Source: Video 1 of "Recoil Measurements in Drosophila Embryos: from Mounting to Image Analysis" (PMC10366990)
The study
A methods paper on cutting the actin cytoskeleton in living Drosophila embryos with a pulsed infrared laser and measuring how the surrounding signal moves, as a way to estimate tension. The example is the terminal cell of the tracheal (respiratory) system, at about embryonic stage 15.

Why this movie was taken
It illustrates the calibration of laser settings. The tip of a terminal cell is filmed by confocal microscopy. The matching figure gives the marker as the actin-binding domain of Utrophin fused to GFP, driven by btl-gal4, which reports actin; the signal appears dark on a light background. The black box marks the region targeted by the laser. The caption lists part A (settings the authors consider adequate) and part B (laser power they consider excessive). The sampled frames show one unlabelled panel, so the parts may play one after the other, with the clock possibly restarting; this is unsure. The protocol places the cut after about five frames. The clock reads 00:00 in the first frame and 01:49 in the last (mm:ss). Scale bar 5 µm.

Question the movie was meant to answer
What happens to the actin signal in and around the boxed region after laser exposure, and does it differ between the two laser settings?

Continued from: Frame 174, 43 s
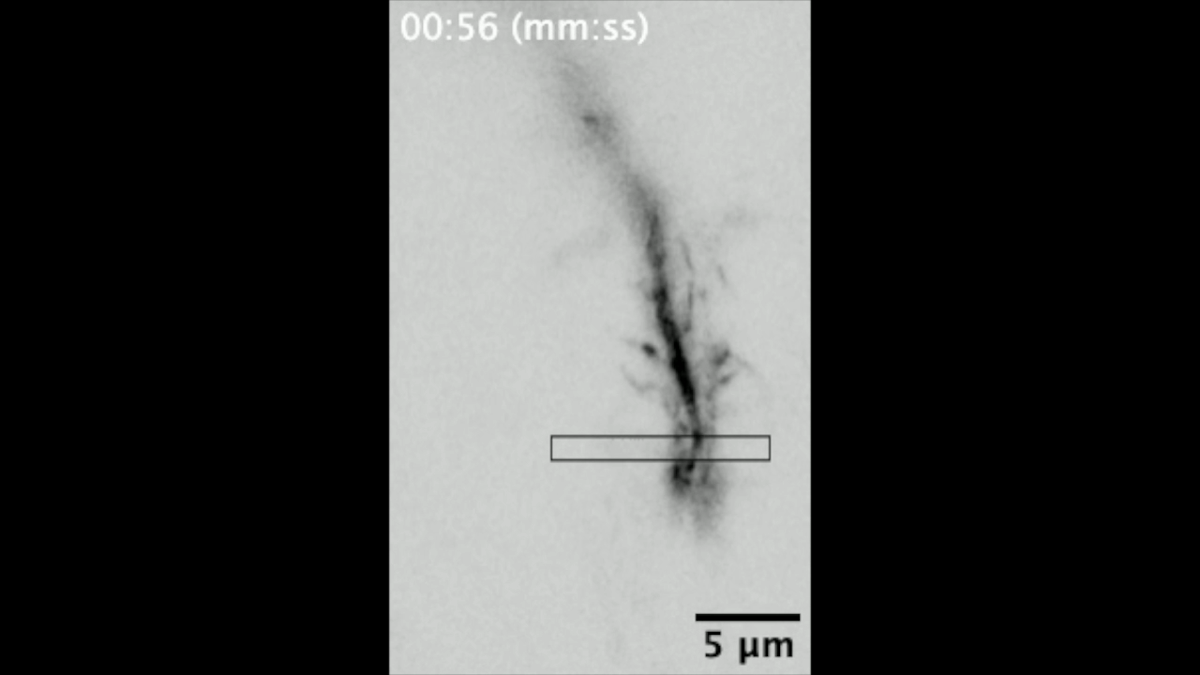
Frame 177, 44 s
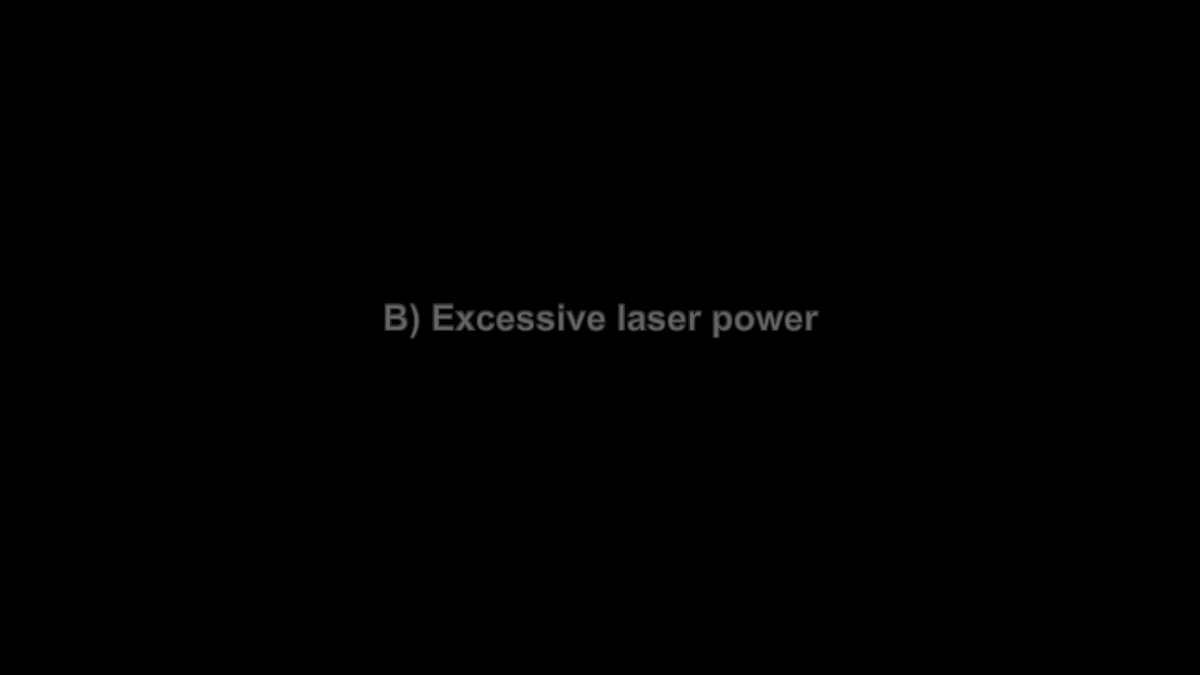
No cell is visible here: a title announces part B, excessive laser power, so the events up to 00:53 belong to part A, the settings the authors consider adequate. The 00:56 image flashed up only for an instant before the title, far more briefly than any earlier one, and had jumped in depth. It may already belong to the next recording, and the real time since 00:53 may be longer than the clock suggests.

The terminal cell's response fits adequate settings. Its axial actin was severed and its distal end retracted within about three seconds, while the branch, tip and flank filopodia largely persisted, and dense actin had narrowed the gap by the end. Whether the thin strand seen at 00:56 was rebuilt or brought together from surviving cortex remains unresolved.

In zebrafish neurons, pulsed infrared exposure has produced a micro-cavitation bubble that vanished soon afterwards, with the target losing much of its fluorescence [PMC7005178]. Displacement of that kind would partly reflect the blast or cell damage rather than stored tension. In part B, I would look for damage spreading beyond the box, loss of cortical continuity, collapse of the tip, and signal that fails to recover.

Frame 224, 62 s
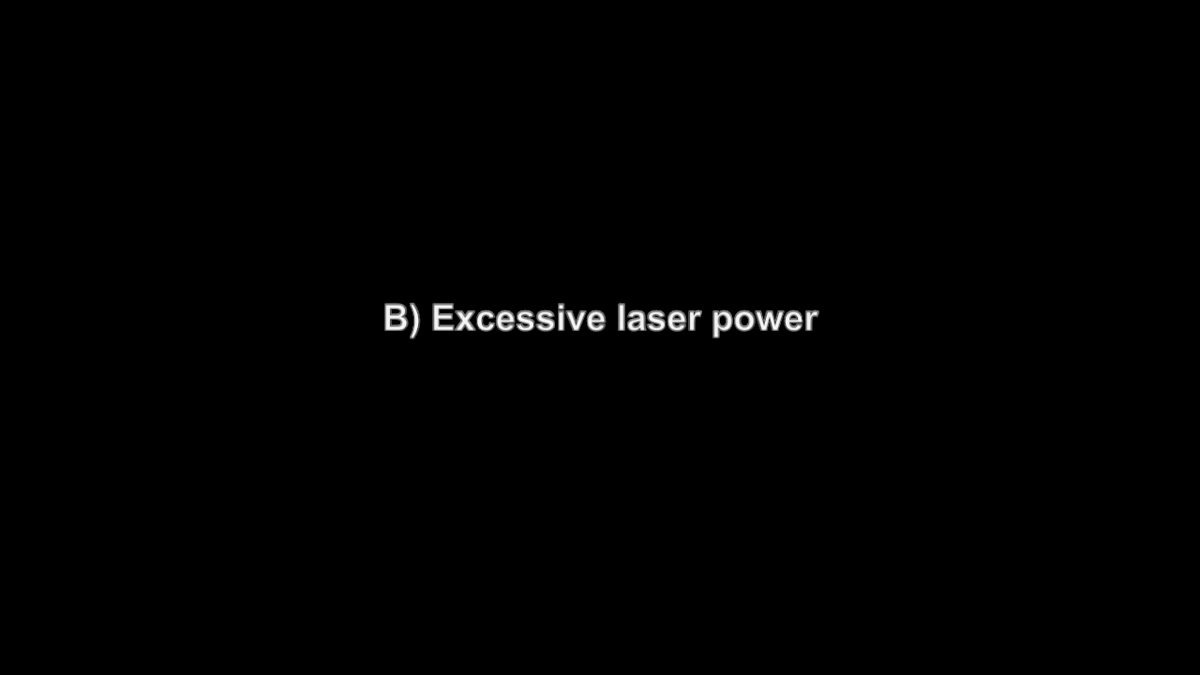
The terminal cell is still out of view: the part B title stays up for the whole interval, so nothing here bears on how actin responds to excessive laser power. The seconds spent on the title are not biological time, and they cannot be read as a pause in the response or as recovery of the cell from part A.

When imaging resumes, the cell shown may be a different one, so its pre-cut actin layout and baseline drift should be judged afresh. The most useful comparison will be the first interval after exposure. In part A, one cable end recoiled about 3 µm while the tip and flank filopodia stayed nearly in place. Displacement confined to the cut structure would again suggest released tension, whereas outward displacement in all directions, or a lasting hole with loss of neighbouring actin, would point to laser damage.

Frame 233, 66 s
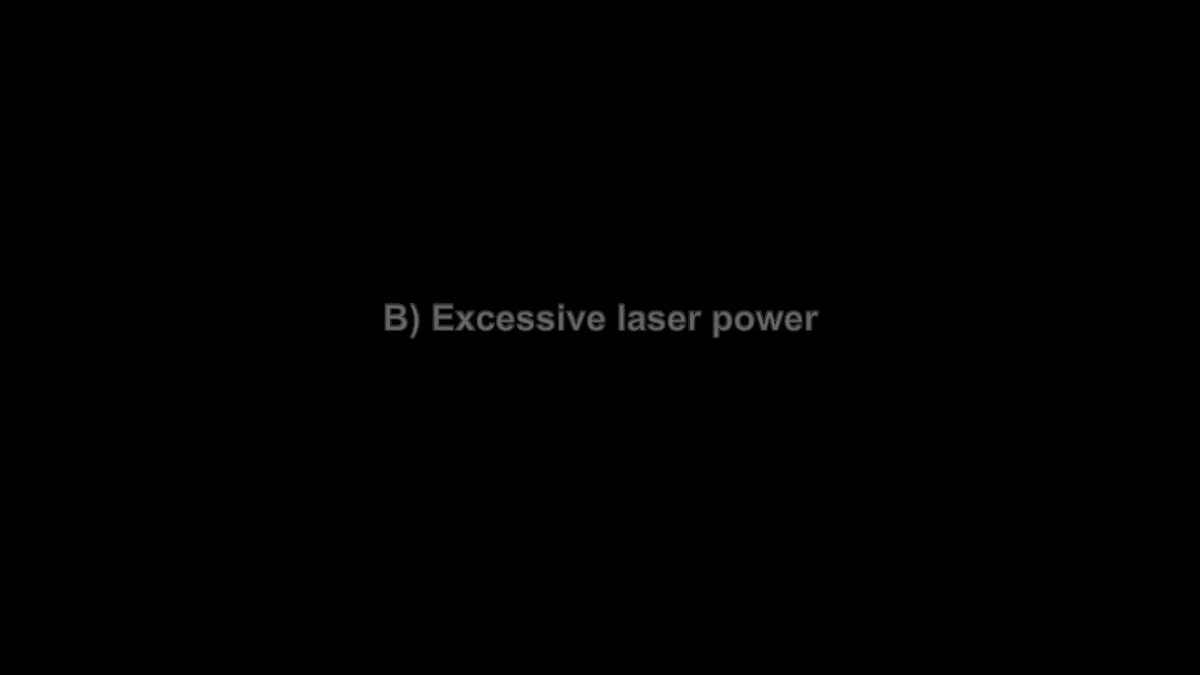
No terminal cell has returned to view: the part B title is only fading out, so this interval tells us nothing about how actin responds to excessive laser power. The fade is an edit between recordings, not loss of Utrophin-GFP signal, and no biological time can be read from it.

The comparison with part A therefore still rests on what comes next: first the actin layout and baseline movement of the cell before exposure, then the first interval after it.

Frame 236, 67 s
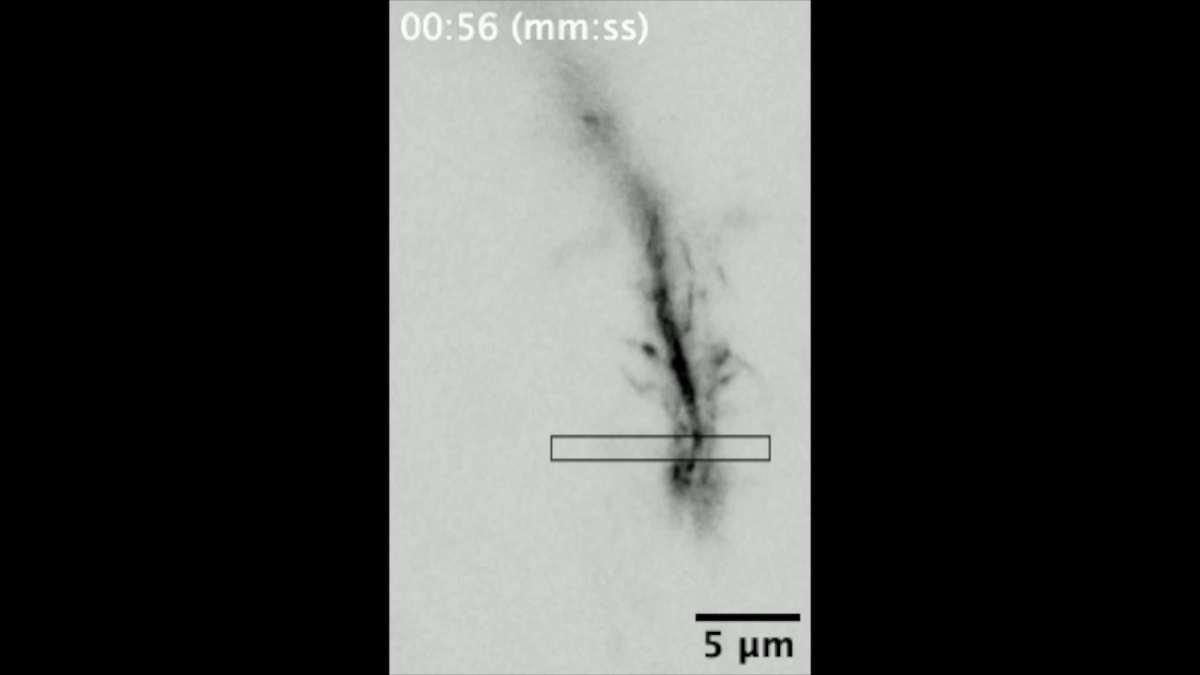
The same terminal cell enters part B, rather than a different one. The image at 00:56 is the one that flashed up before the title: the knobbed and curved flank protrusions, clumped tip actin and thin strand entering the box are identical. It is therefore best taken as the opening of part B. Its abrupt change in depth from 00:53 suggests refocusing or a restart, so the real interval may exceed the three seconds on the clock. Nothing suggests that the stronger exposure has happened yet: the box holds no cleared hole, and actin on both sides is intact.

The dense cable narrows to a strand that reaches a compact spot at the box's near edge, then continues more faintly to the tip clumps, flanked by fine, probably cortical strands. Actin therefore nearly spans the earlier cut.

This cell is not a fresh control. Its first cut already released tension, and a recently rejoined strand may carry less load. A smaller recoil would therefore not mean a weaker laser effect, whereas a large displacement in all directions would point to damage.

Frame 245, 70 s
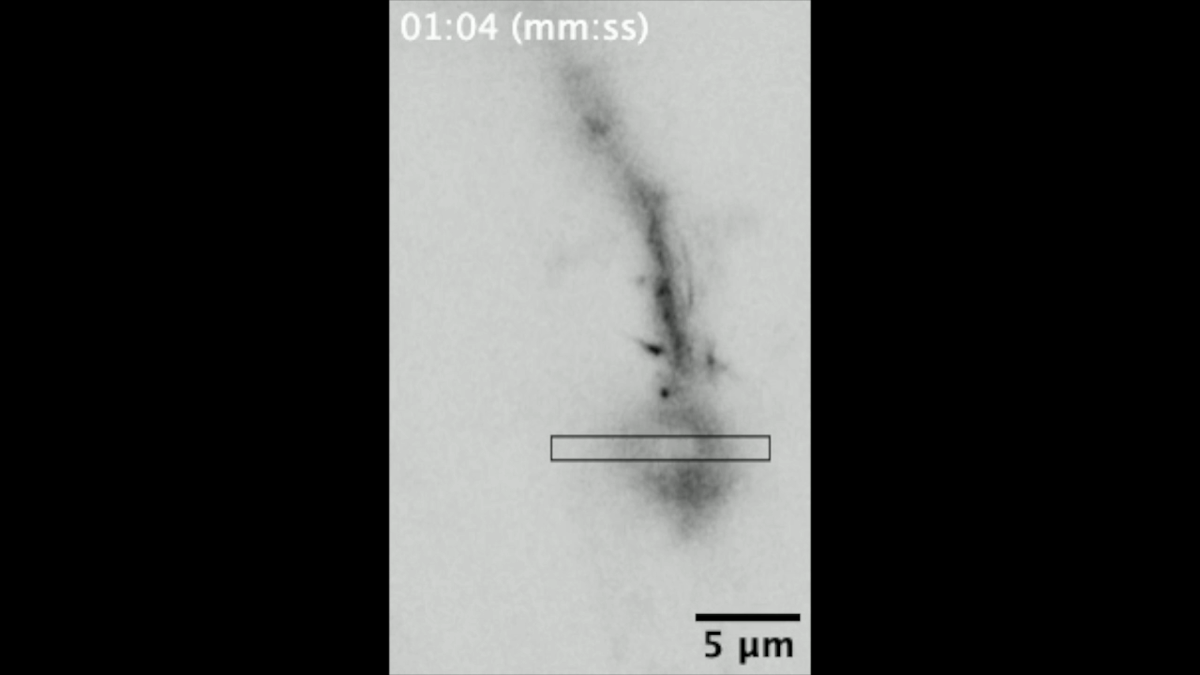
The stronger laser exposure has disrupted the terminal cell's whole distal end, not just its axial cable. Through 01:02 the actin strand, tip clumps and flank protrusions stayed essentially stable. By 01:04 the strand and clumps have vanished, replaced by a diffuse Utrophin-GFP haze about 6–7 µm wide, roughly twice the former branch, and paler at its centre.

This spread on all sides suggests a cavitation bubble or local swelling that pushes the distal cell out of shape and focus. Signal around the tip rises by about half while the proximal branch hardly changes, so reporter has been displaced toward the tip rather than simply bleached. Actin filaments may also have broken or reporter escaped through damaged membrane, but the blur cannot show this. The knobbed protrusion beside the stump stays sharp, so the disturbance is not just defocus of the whole view.

The dense cable now ends about 2 µm nearer the cell body, and its bands further back shift the same way by about 0.2–0.4 µm, more than after the first cut. This cannot be read as released tension alone, because outward pushing and loss of focus are mixed in. The curved protrusion disappears, the opposite flank cluster shrinks, and a compact actin spot remains between stump and box, possibly a fragment of cortex or filopodial base.

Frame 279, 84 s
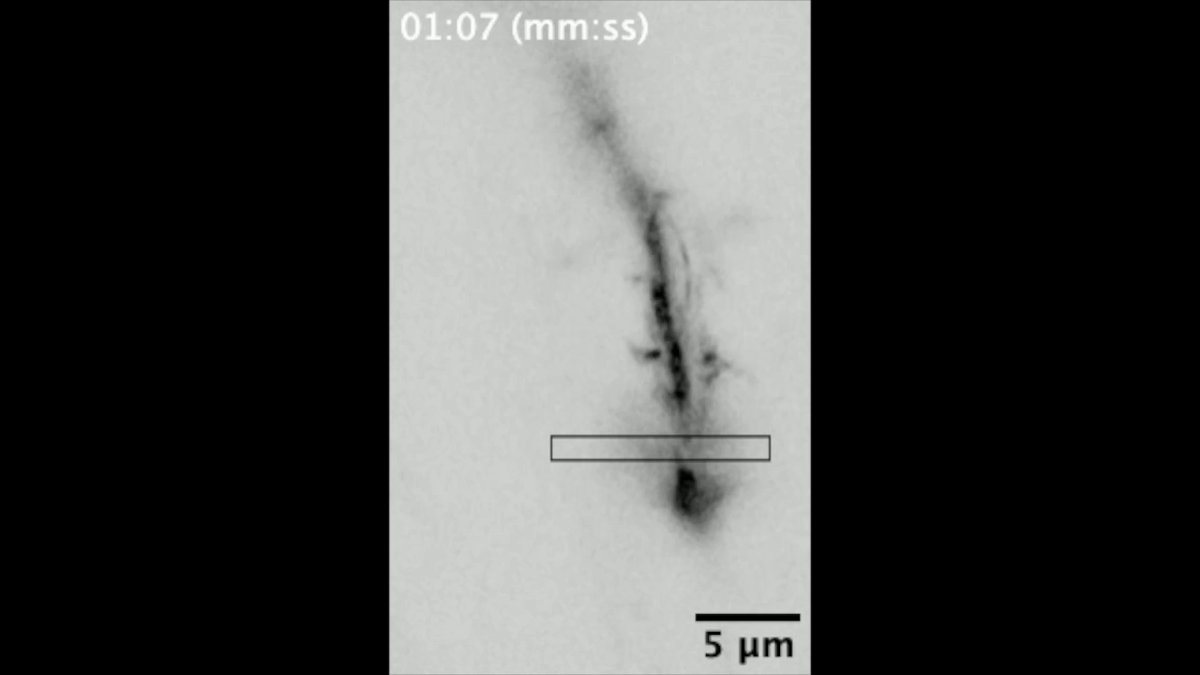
The swollen distal end of the terminal cell has collapsed back within about three seconds of clock time; the long hold at 01:04 was a freeze in playback, not a stable state. By 01:07 the broad haze has mostly drawn in toward the branch axis, its pale centre is gone, and a dense actin clump a little over 2 µm long has appeared at the tip. Such rapid reversal suits a transient cavitation bubble or swelling that pushed the cell out of shape and focus. The remaining haze beside the box could be released reporter or damaged cell material.

The cable is sharper and beaded, and its dense end lies about 2 µm nearer the box, within a few tenths of a micron of where it was at 01:02. The apparent recoil at 01:04 has therefore left no clear retraction of the dense cable. What is still missing is the thin strand: a sparse gap of about 3 µm remains, with only faint actin crossing it.

The lasting displacement is on the tip side. Before the exposure, dense tip actin reached back into the box; now it lies wholly beyond it, with its far margin about 1.5 µm further out, and the tip's signal is nearly double that at 01:02. Actin may have been driven distally and compacted, or the freed tip end may have retracted outward. Actin returning to focus could contribute, though the proximal branch brightens only slightly; de novo assembly probably explains less.

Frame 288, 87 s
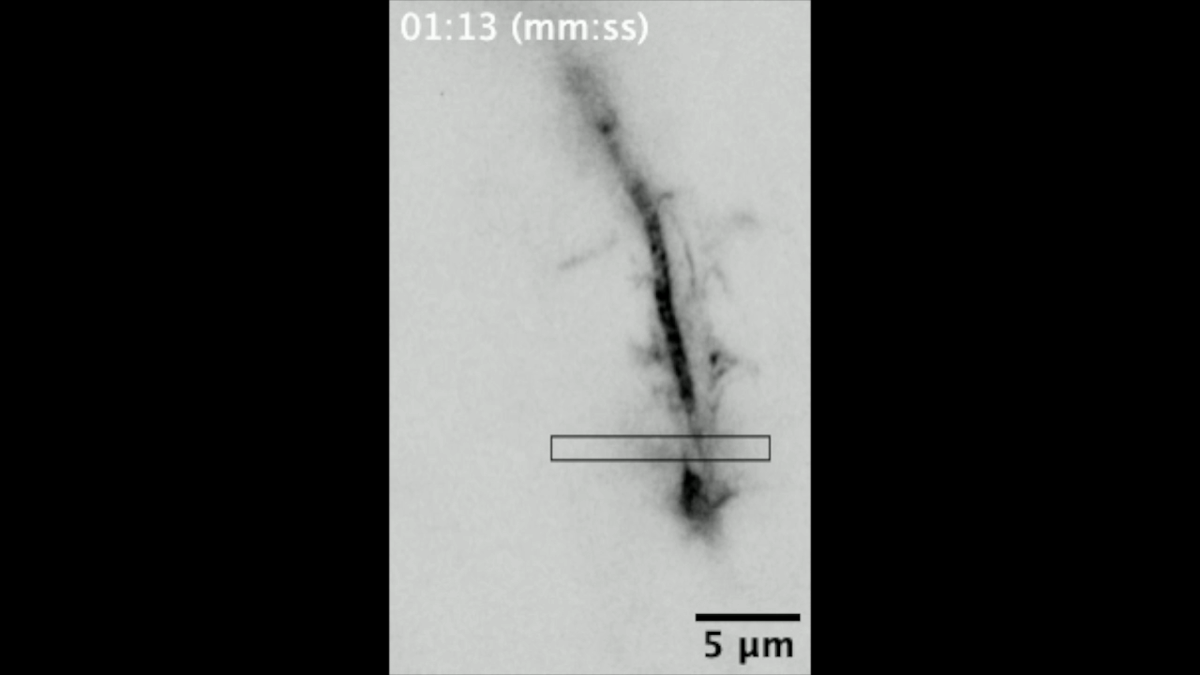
The terminal cell's branch is settling back toward its original outline after the overpowered exposure, and some actin continuity across the box is becoming visible. By 01:10, fine strands extend from the tapered stump into the box, and by 01:13 a thin, faint strand crosses it to pass beside the tip clump. The branch is therefore probably not completely severed, though I cannot tell surviving cortex from newly assembled actin. The dense cable end advances only about 0.5 µm and a wide sparse gap remains, so the cable itself is not restored.

The tip keeps its compact clump but now shows a sharp side spike, probably a surviving or re-extending filopodium. The flank cluster resolves into a fork while the knobbed protrusion opposite blurs and the proximal cable sharpens, so a focal shift contributes to this apparent recovery.

The diffuse haze thins but lingers on one side of the box. This fits slowly dispersing reporter or debris from local damage, although out-of-focus membrane remains possible.

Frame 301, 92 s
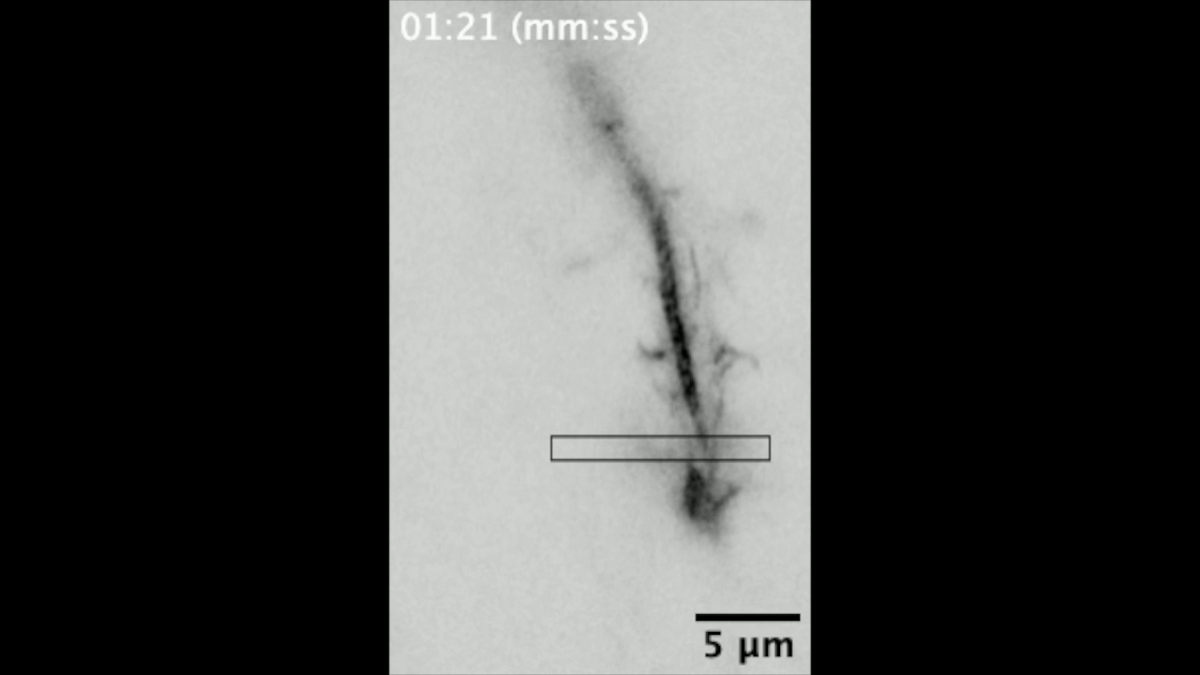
The terminal cell is recovering slowly, with no second recoil and no collapse of the branch after the overpowered exposure. By 01:21 the cable's cut end has become a finer taper that reaches the near edge of the box, while its dense part advances less than 0.5 µm. Only faint strands cross the remaining gap of roughly 2 µm to the tip, so the cable is not restored. Actin could be assembling or aligning along surviving cortex. However, the proximal cable blurs as the knobbed protrusion sharpens into a hook, so a changing optical section contributes.

The tip clump loses some density but keeps its place and side spike. This fits compacted actin starting to loosen, or partial defocus, and argues against continuing contraction. The flank cluster's compact spot fades into a curved, forked process, suggesting that filopodial actin near the wound persists and may still remodel. Slight sideways movement is shared by cable, cluster and tip, so it is drift. Faint haze still lingers beside the box.

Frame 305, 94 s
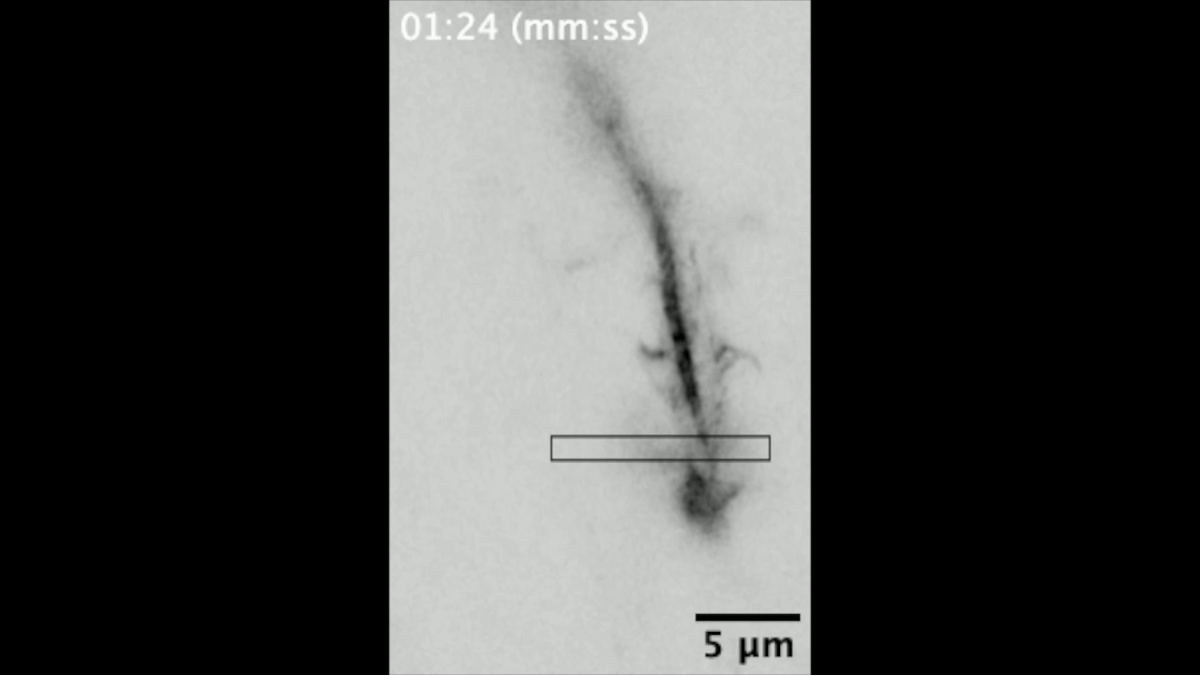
The terminal cell has largely settled after the overpowered exposure, and the severed cable neither recoils nor regrows measurably between 01:21 and 01:24. Its dense end stays in place, the fine taper still reaches the box's near edge, and only faint strands continue toward the tip. The surviving cortex and drag are probably balancing whatever tension remains.

The tip's actin clump is the main exception: its dense core gives way to a rounder, more even patch in the same position. Compacted actin may be loosening, continuing the trend at 01:21, though this is also what a slightly different optical section would show. The tip's spike persists but is softer.

Beside the wound, the hooked protrusion and the opposite forked process hold their shape, so these filopodia are stable over this interval. The thin strand alongside the cable further back fades into fragments, and the cable's banding changes without any change in its path. Both fit a focal shift better than actin breakdown, since the nearby filopodia are unaffected.

